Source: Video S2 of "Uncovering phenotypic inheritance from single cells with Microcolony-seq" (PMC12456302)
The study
The authors pick very small colonies (microcolonies), each grown from one bacterium, and use RNA sequencing, genome sequencing and phenotype tests on the same microcolony to look for differences between cells that are passed on to descendants. This part uses wild-type enteropathogenic Escherichia coli (EPEC, strain E2348/69), grown in DMEM and plated on anaerobic LB agar; the microcolonies studied here were all of the virulent type and looked alike.

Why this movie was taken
RNA sequencing split these microcolonies into two groups differing in flagellar and chemotaxis gene expression. The movie follows single cells from one microcolony of each group: left, microcolony #1; right, microcolony #9. The cells are under agar moulded into microscopic pools (100 µm deep, 450 µm across) in which bacteria can swim freely. The images look like phase contrast, with no fluorescent marker; the microscope used a 100x objective and a 37°C enclosure. Scale bar 10 µm. The frame interval and total duration are not stated.

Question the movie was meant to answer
How do individual bacteria from each microcolony move, and how alike are cells within the same microcolony?

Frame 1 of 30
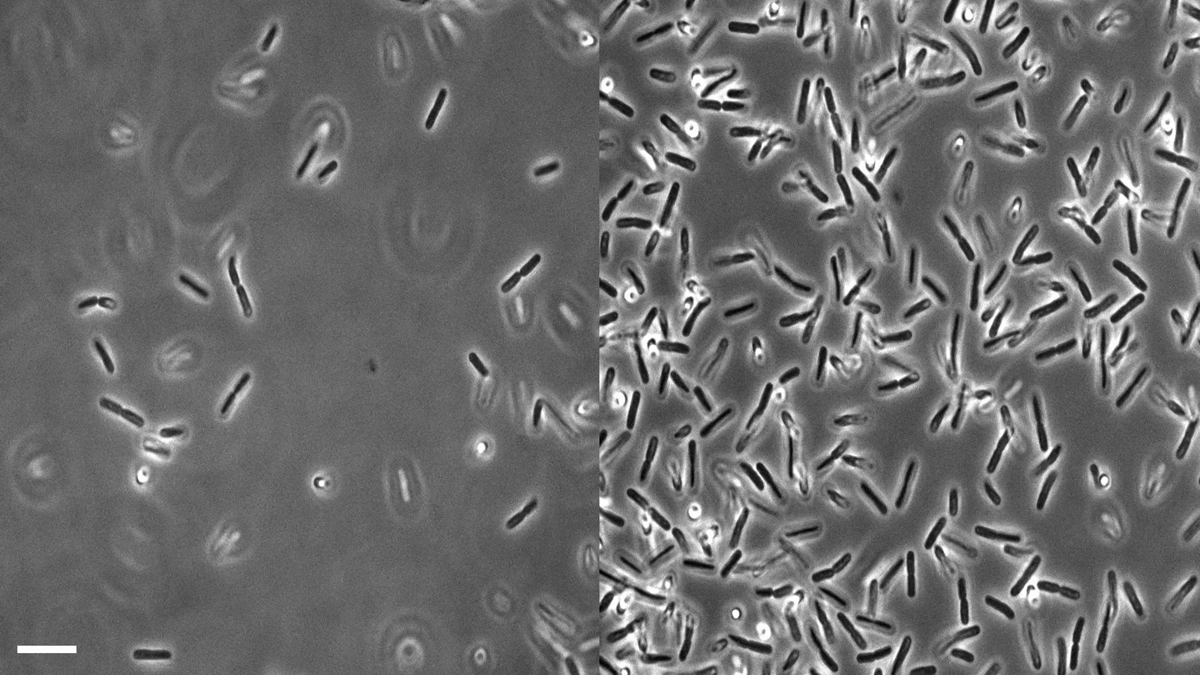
Each rod is a wild-type EPEC cell, and each panel samples the descendants of one founder bacterium: microcolony #1 on the left, #9 on the right. In E. coli generally, FlhDC switches on the genes for the flagellar basal body and hook, then FliA (sigma-28) switches on flagellin, motor and chemotaxis genes. Proton-driven motors turn the filaments. Counter-clockwise rotation bundles them for a run, and CheY-P favours clockwise rotation and a tumble. The filaments are too thin to see here, so displacement will have to report whether the RNA difference between groups yields working motors, and whether sister cells share that state.

Cells in both panels look intact and dense, and several are pinched at mid-cell, so they were growing and dividing recently. Microcolony #1 cells are sparse and spread through depth, many reduced to defocused rings, with some seen end-on. Microcolony #9 cells are crowded and mostly lie flat near one plane, with a minority tilted or upright. Swimming could keep the first population suspended while non-swimmers settle, but that is a guess: loading density or focal height could produce the same contrast. One frame cannot separate swimming from drift or Brownian motion, so motility is still undetermined.

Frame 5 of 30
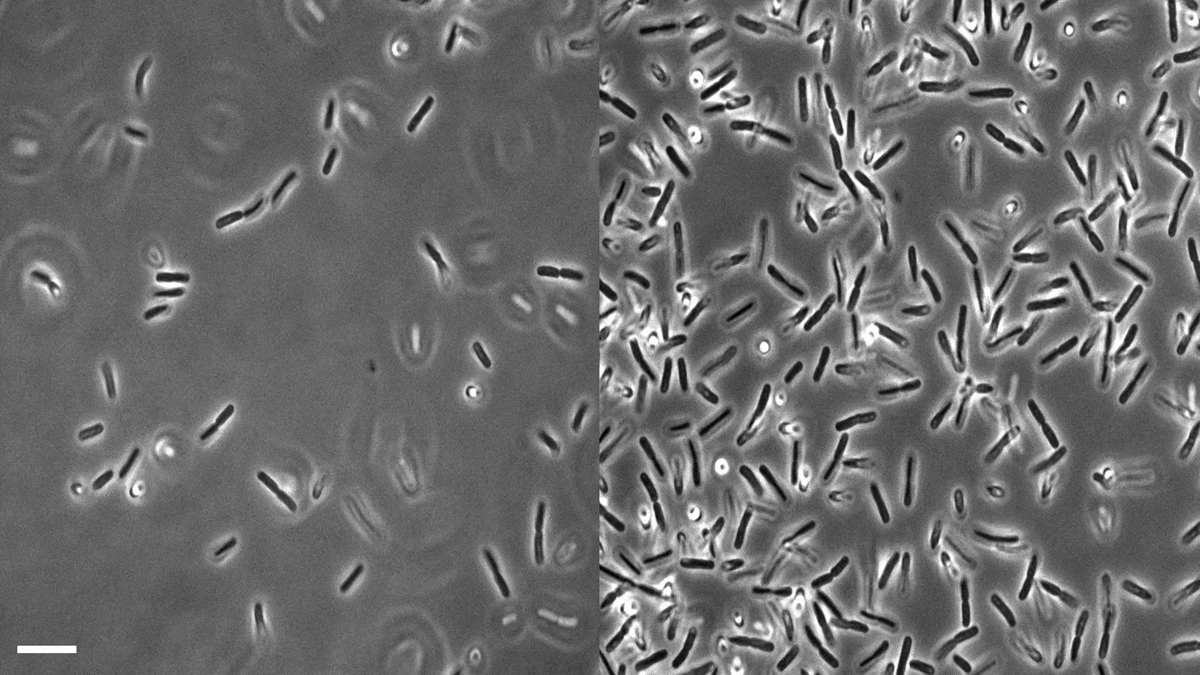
Microcolony #1 cells are swimming, while microcolony #9 cells mostly only jitter. One pinched #1 cell travels almost along its long axis for about 30 µm and stays in focus, as expected of a run driven by a flagellar bundle; a cell preparing to divide can evidently still swim. Many #1 neighbours change place or focal depth too much between frames to follow. Others barely travel: a second pinched cell creeps only a few micrometres, and an upright cell tilts flat in place. Such mixed movement argues against bulk flow carrying them all. The slow ones may be tumbling, stuck or lacking active motors.

In #9, most cells keep their positions and neighbours, with small shifts and tilts consistent with Brownian motion. This probably means few working flagella, and fits weaker flagellar gene expression, although crowding or adhesion to the surface could also hold cells back. The guess that swimming keeps #1 suspended gains some support.

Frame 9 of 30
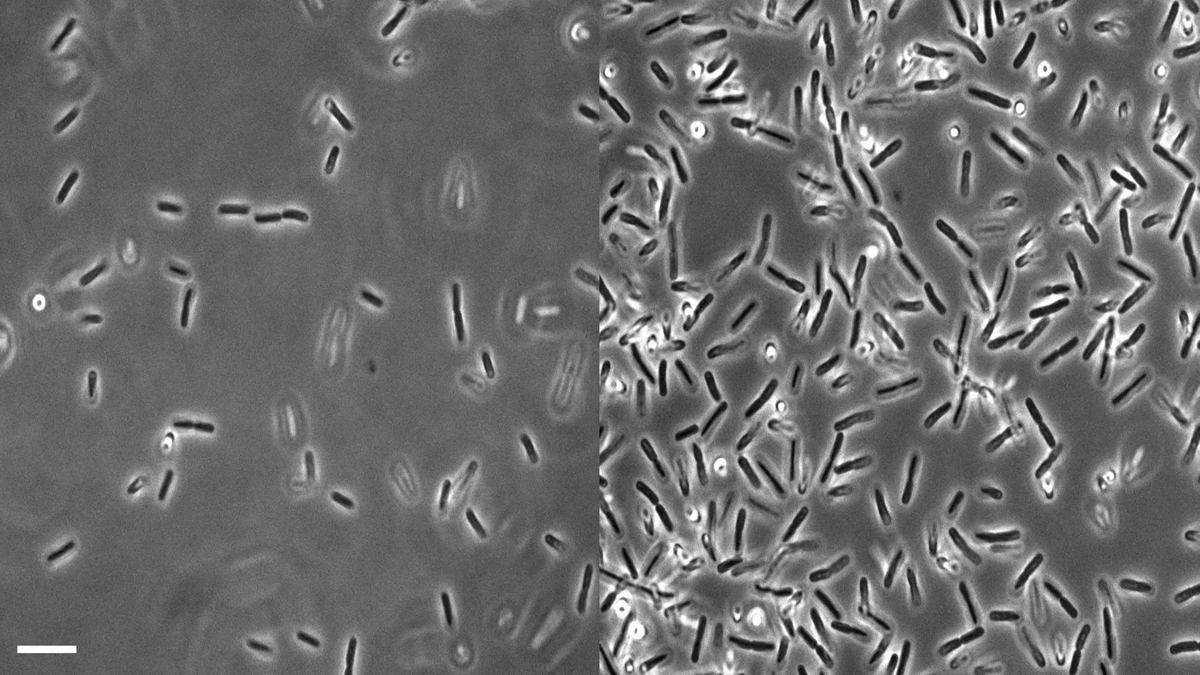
Microcolony #1 keeps swimming, but its sister cells clearly differ in how far and how steadily they travel. One long pinched cell swims up into focus, slows to a 3-4 µm step, then backs away along nearly the same axis at 8-9 µm per frame, about 17 µm in two steps, with the opposite pole leading. In E. coli such head-to-tail reversals are known, especially when cells are blocked, and in wild-type swarm cells they usually involve motors switching direction and the filaments changing shape [PMC7326100]. A second long pinched cell advances only about 7 µm while its body axis keeps turning in the sense it has followed since the first frame. A third shifts about 4 µm yet turns by roughly 50°, and a shorter cell beside the traffic hardly moves at all. That stationary cell argues against stage drift or bulk flow. Slow turning could reflect weak or poorly bundled flagella, drag near a surface or rotational diffusion, which longer rods should resist more.

In #9, cells hold their places and even the open gaps between groups persist, with only small tilts and a few local rearrangements. The low-motility behaviour is thus widely shared among these sisters, as expected if they inherited a flagella-low state, though crowding and adhesion remain alternatives.

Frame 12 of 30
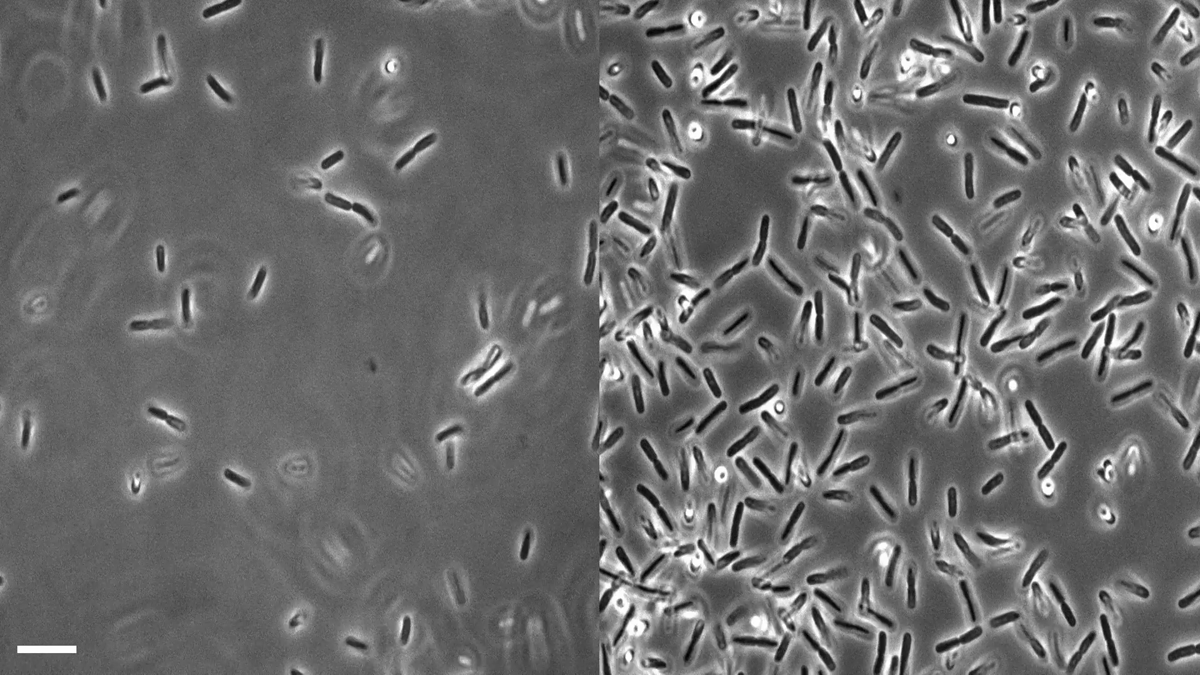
Microcolony #1 keeps swimming, and the long dividing cell that has been turning since the first frame now makes better headway. It advances another 12 µm or so, about 4-5 µm per frame, mostly along its long axis, and its axis swings by roughly 25° more in the last step. It first moved one way, then sideways, and now begins to bend back, always turning in the same sense, so this is a smooth arc and not a single tumble. Sustained headway favours flagellar propulsion over Brownian motion. E. coli near a surface generally swims in circles because body and bundle counter-rotate [PMC4438609], which probably explains the arc, though the distance to a surface is unknown. Elsewhere, two long cells draw close and end up nearly parallel, perhaps through hydrodynamic or steric alignment.

The slowly turning pinched sister stays local, shifting only about 5 µm. A few out-of-focus #1 cells also keep their position and depth while only rotating or drifting slightly, so being off the focal plane does not by itself indicate swimming. This weakens my earlier link between swimming and suspension.

In #9, nearly all cells keep the same neighbours, with only tilting and jitter. The contrast between colonies therefore persists, although #1 itself is mixed.

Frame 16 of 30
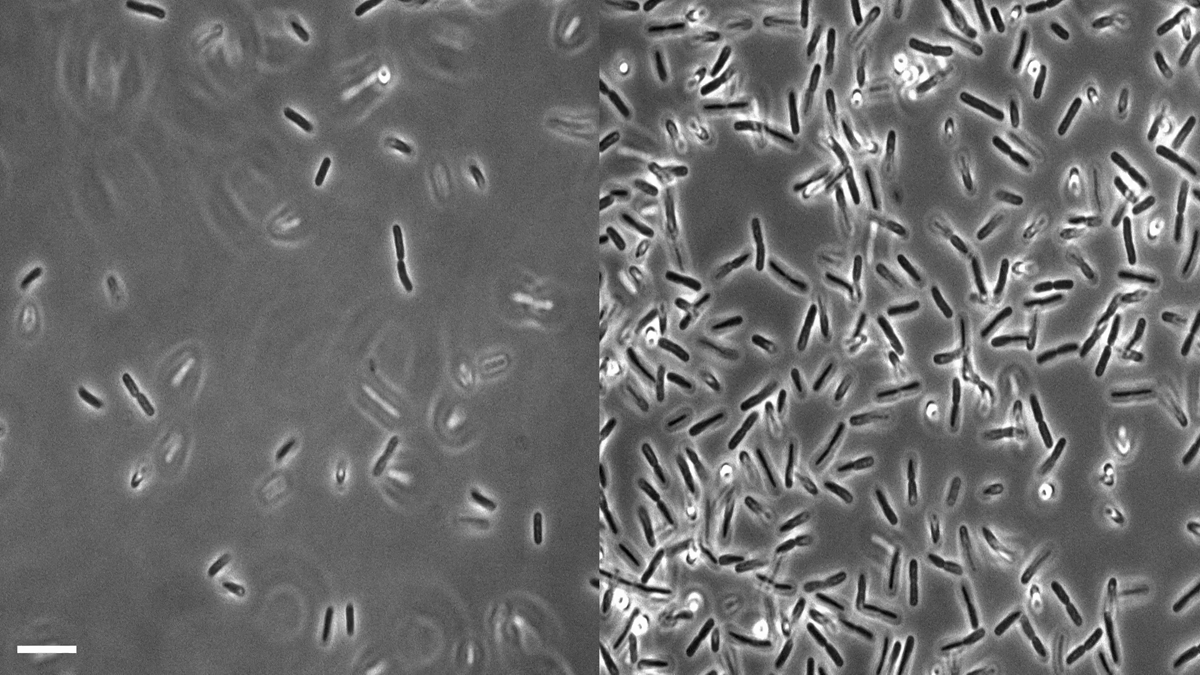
In microcolony #1, the dividing cell followed earlier completes a U-turn. It covers another 12 µm at about 3-4 µm per frame, slowing slightly at the end, while its body axis and heading swing together by roughly 50°. Since the first frame it has travelled about 47 µm while its heading turned by roughly 170° in the same sense, an arc about 15 µm in radius. Such persistent curvature fits near-surface circling, in which bundle and body counter-rotate, better than a series of tumbles or collisions; uneven drag on the long, slightly bent cell is another possibility.

What appears to be a single defocused rod advances 9-10 µm per frame, roughly along its axis, and also curves. A short cell near the dividing one shifts only 2-3 µm, and an upright cell stays put. The short cell has stayed within about 3 µm since the first frame, so its lack of headway is lasting and not a brief pause. Sister cells thus seem to span fast, slow and nearly stationary behaviour.

In #9, nearly all cells keep their neighbours and the open gaps persist, with tilting and slight reshuffling at one gap edge, so widespread low motility still holds.

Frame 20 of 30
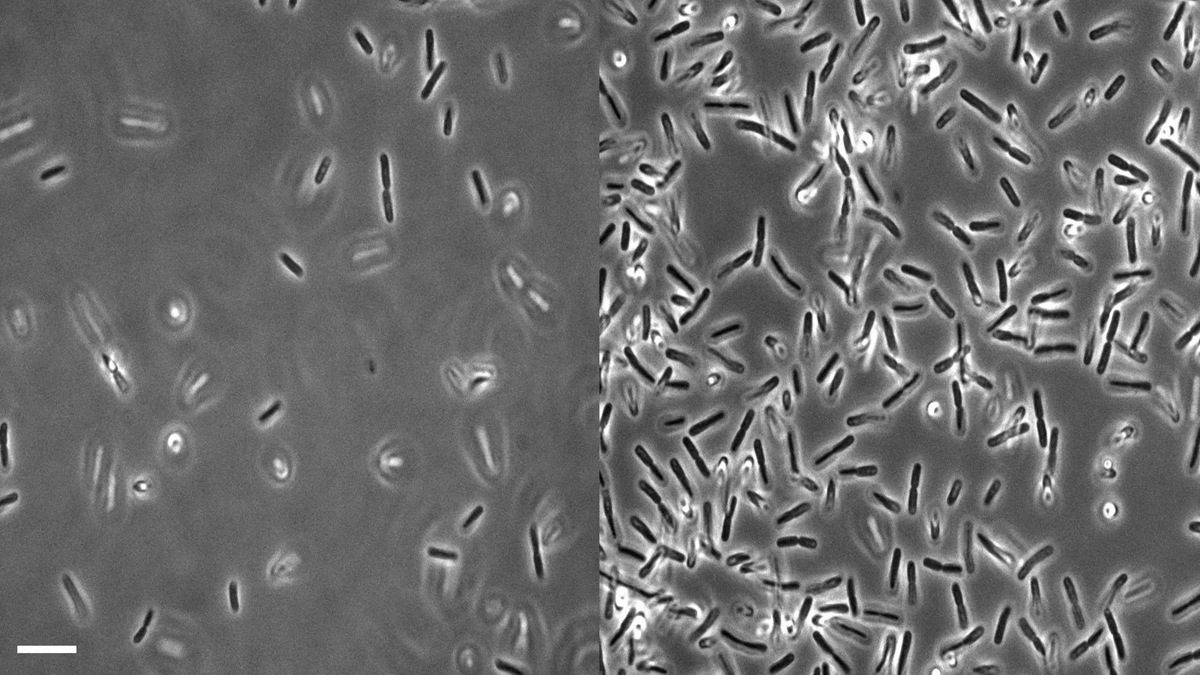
In microcolony #1, the long dividing cell that made the U-turn now stops and reverses. It creeps about 2 µm further, tilts by 10-15° and partly back, and lies almost where it was two frames earlier. It then leaves along nearly the same axis in the opposite direction, about 6 µm in one step and 7 µm in the next, so the pole that trailed now leads. This is faster than its approach at 2-4 µm per frame. A tumble that turned the whole body would have swung the long axis, which did not happen. More probably the filaments left one side of the cell and formed a bundle on the other, a head-to-tail change known in E. coli [PMC7326100]. Whether motor switching, a collision or an unseen obstacle set it off cannot be told. Some fast-slow differences I noted may therefore be momentary states rather than lasting ones.

The other pinched cell creeps 1-2 µm per step. Several out-of-focus cells, including an adjacent pair, hold position and only rock or tilt while swimmers pass. This again argues against bulk flow and suggests that some sisters are stuck or lack effective propulsion.

In #9, most cells keep their neighbours and the open gaps remain, so low motility still dominates despite local reshuffling.

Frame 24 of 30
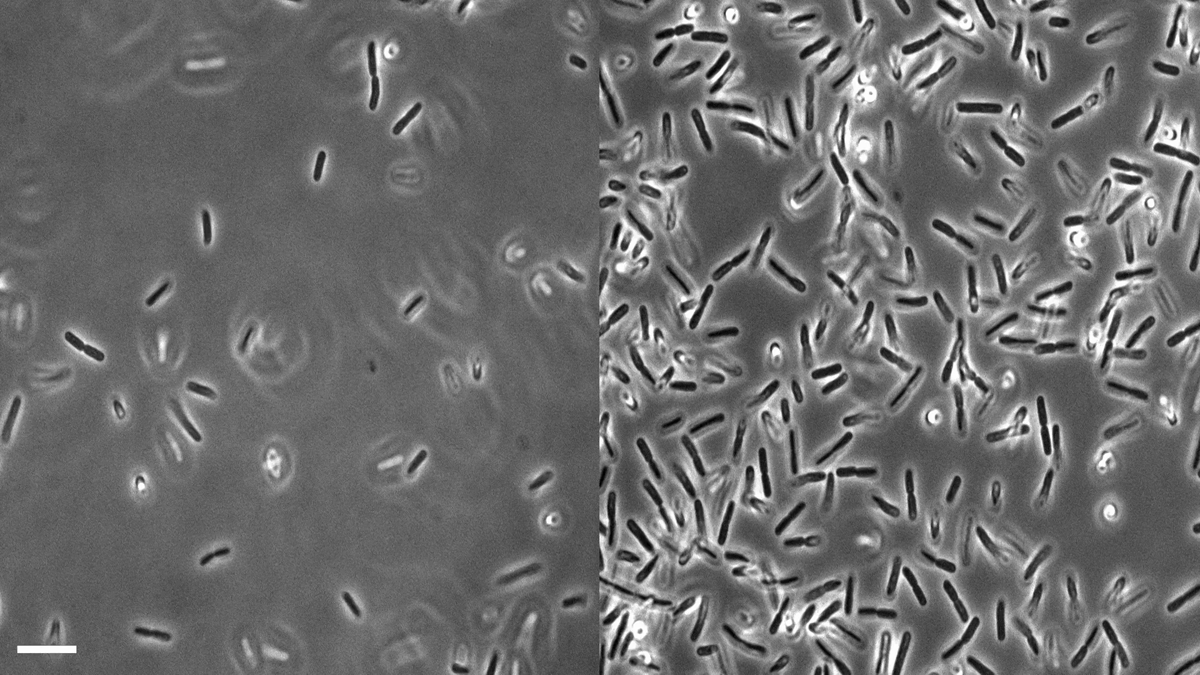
In microcolony #1, the long pinched cell that had paused now sustains a run, so its pause was a passing state rather than a lasting loss of propulsion. It covers about 19 µm in nearly even steps of 4-5 µm along its long axis. This steady thrust suggests a stable flagellar bundle even though a deep constriction marks the future daughters, which sit at a slight angle to each other late in the run.

A faster, shorter sister travels about 7 and then 9 µm per frame, its body and heading turning together along a smooth curve. Curving is therefore not peculiar to dividing cells; near-surface swimming could explain it, though its distance from a surface is unknown. Beside the runner's path, another short cell stays within about 1 µm and only tilts, again excluding bulk flow; it may be tethered or lack working motors.

In #9, one rod rotates roughly 35° in place while most sisters keep their neighbours and open gaps, so low motility persists.

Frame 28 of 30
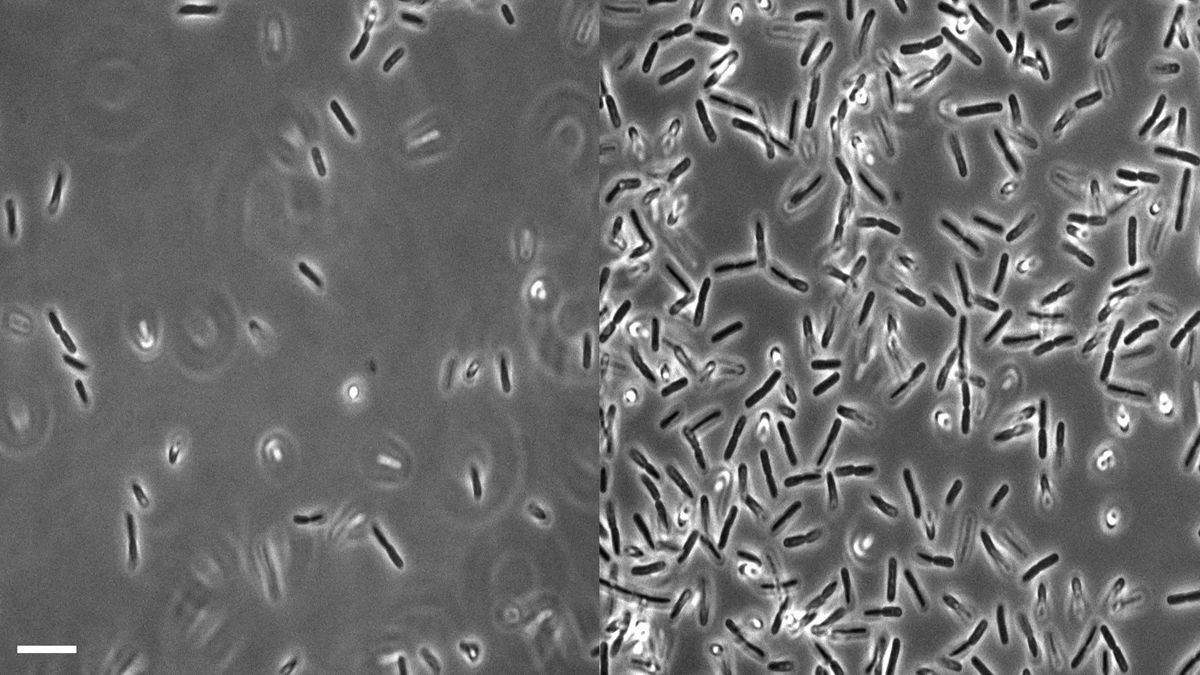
In microcolony #1, swimming sisters take independent directions while others go almost nowhere. One long rod runs about 39 µm, at roughly 9-10 µm per frame and close to its long axis, slipping briefly out of focus. Another long rod heads the opposite way at about 7 µm per frame before leaving the focal plane. Opposed runs are hard to explain by flow and fit self-propulsion by flagellar bundles. The fastest cell here is long, so length alone does not set speed.

A short, deeply pinched cell also swims about 17 µm, whereas a longer pinched sister creeps about 1 µm per frame while its axis rocks. Constriction therefore cannot by itself account for slow movement; bundle or motor activity, or surface contact, probably differs. A short rod stays within 1 µm but turns about 30°, and an out-of-focus pair holds position.

In #9, most neighbours and gaps persist. One rod beside a gap pivots in place, consistent with Brownian motion or loose attachment.

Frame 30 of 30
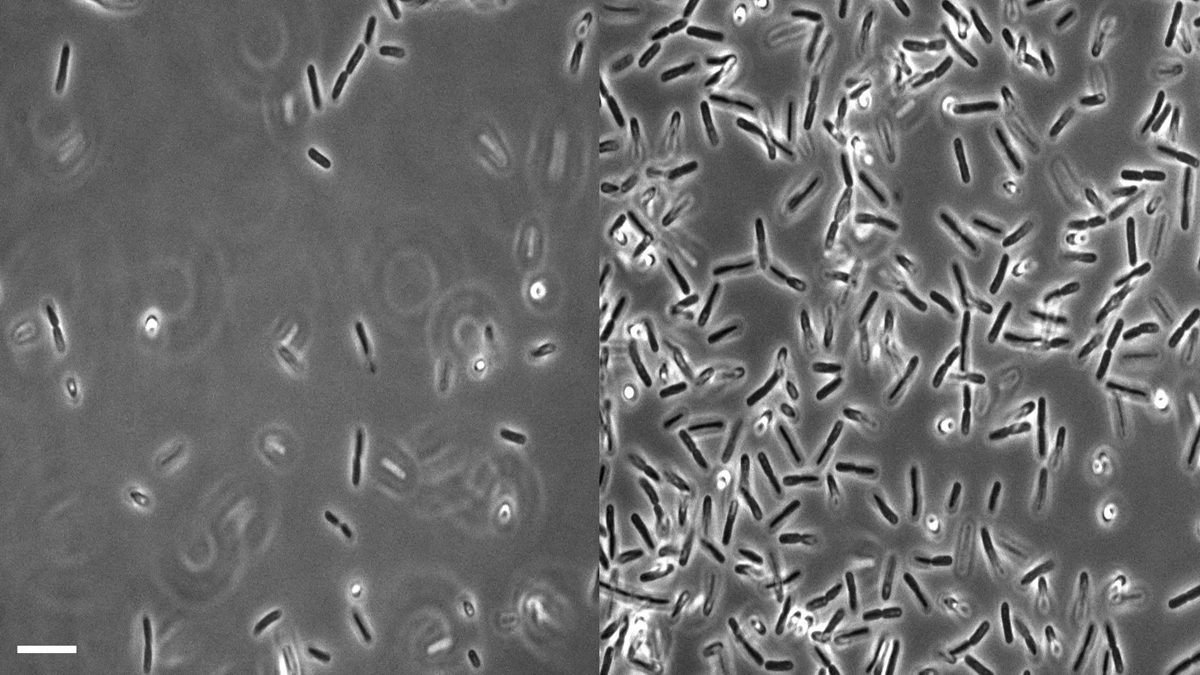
Microcolony #1 ends as a population of swimmers whose speed varies both between sisters and within single cells. One long pinched cell runs about 16 µm at a steady 8 µm per frame while its axis and heading curve together, and a shorter rod covers 6-7 µm per frame, consistent with working flagellar bundles. A short, deeply constricted cell, probably the earlier 17-µm swimmer, now moves only 2-3 µm per frame and turns about 50°. Slow movement can thus be a passing state, perhaps a loosened bundle or contact with a surface. For one short rod it is lasting: it has jittered and turned within about 3 µm since the first frame, as a tethered cell would. An upright cell and several defocused sisters also hold position, ruling out bulk flow.

In #9, nearly all cells again only tilt and reshuffle slightly. Across the movie the trackable ones wander by about 0.5 µm (root mean square) in one frame, 1 µm in four and 2.4 µm in twenty, the square-root growth expected of free Brownian motion and not of firmly attached cells. Cells in the sparser areas wander no less and no more like swimmers than those in dense areas, and no in-focus rod runs across a gap. Firm adhesion and local crowding therefore explain the low motility poorly, and few working flagella become the likelier cause. This matches an inherited flagella-low state, but filaments and gene expression are not visible, so the movie supports that link without proving it.

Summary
EPEC swims when FlhDC and then FliA switch on the flagellar and chemotaxis genes and the motors turn the filaments as a bundle. The frame interval is not given, so times here are frame numbers.

In microcolony #1, swimmers are evident by frame 5 and persist to frame 30. Cells ran along their long axes, often at about 4-10 µm per frame, some straight, some curving, and some in opposite directions (frames 25-28). One dividing cell swam a U-turn about 15 µm in radius (frames 1-16), stopped, reversed so that its other pole led (frames 16-20), and ran on (frames 20-25). Another dividing cell reversed in frames 5-9. Some sisters crept or turned; one short rod stayed within about 3 µm throughout, which argues against bulk flow carrying the swimmers.

In microcolony #9, no in-focus cell was seen to run. Cells tilted, jittered and slowly reshuffled, wandering about 0.5 µm per frame and 2.4 µm in twenty frames, as free Brownian motion predicts. Neighbours therefore persist over a few frames and shift gradually over the movie, while the larger open gaps last. The two populations behaved differently throughout, as expected if descendants of each founder share a flagellar expression state, although the filaments and gene expression are not visible here.

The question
The movie answers most of it. Many #1 cells swim, whereas #9 cells only diffuse (frames 5, 9, 16, 24 and 30). About half of the in-focus #1 cells are nowhere near a cell of the previous or next frame, which almost never happens in #9. Cells in #9 look alike. Cells in #1 share a tendency to swim but vary in speed, turning and persistence, and some barely move (frames 9, 20 and 28).

Whether inherited flagellar expression causes this is not shown. Microcolony #9 is far more crowded, but its cells move alike in sparse and dense areas, and their unbounded wandering speaks against firm attachment for most of them, so few working flagella is the likelier reason. Only one microcolony represents each group. Cells leaving focus and the unknown frame interval also prevent a reliable swimming fraction or true speeds.

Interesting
1. Deeply constricted #1 cells swim, and two of them reverse without turning the body (frames 5-9 and 16-20). The two future daughters may each carry filaments, so that the bundle can form behind either half. Head-to-tail reversal is known in E. coli that are not dividing [PMC7326100], so division may not matter. I am confident of the reversals, but not of the mechanism. Labelling the filaments and comparing reversal rates in dividing and newborn cells would test it.

2. Individual #1 cells change speed: the reversing cell nearly stops before it speeds up (frames 16-20), and another probably slows by frame 30. One short rod, in contrast, never leaves its spot, jittering more per frame than #9 cells do yet staying confined, as a tethered cell pushed by its own motors or by passing swimmers might. A snapshot would mix such passing and lasting states. I am moderately sure. Fast three-dimensional tracking, with a *cheY* mutant that rarely tumbles, would help.

3. Some #9 cells stay in touching groups beside persistent gaps, including a branched group in frames 16-30 whose members pivot but stay together. They may adhere to each other, perhaps through bundle-forming pili; EPEC autoaggregates, and more so in a *bfpF* mutant that lacks the retraction motor [PMC4810605]. My confidence is low, since most #9 cells diffuse freely. Density-matched imaging of wild type and *bfpA* mutants would test it.

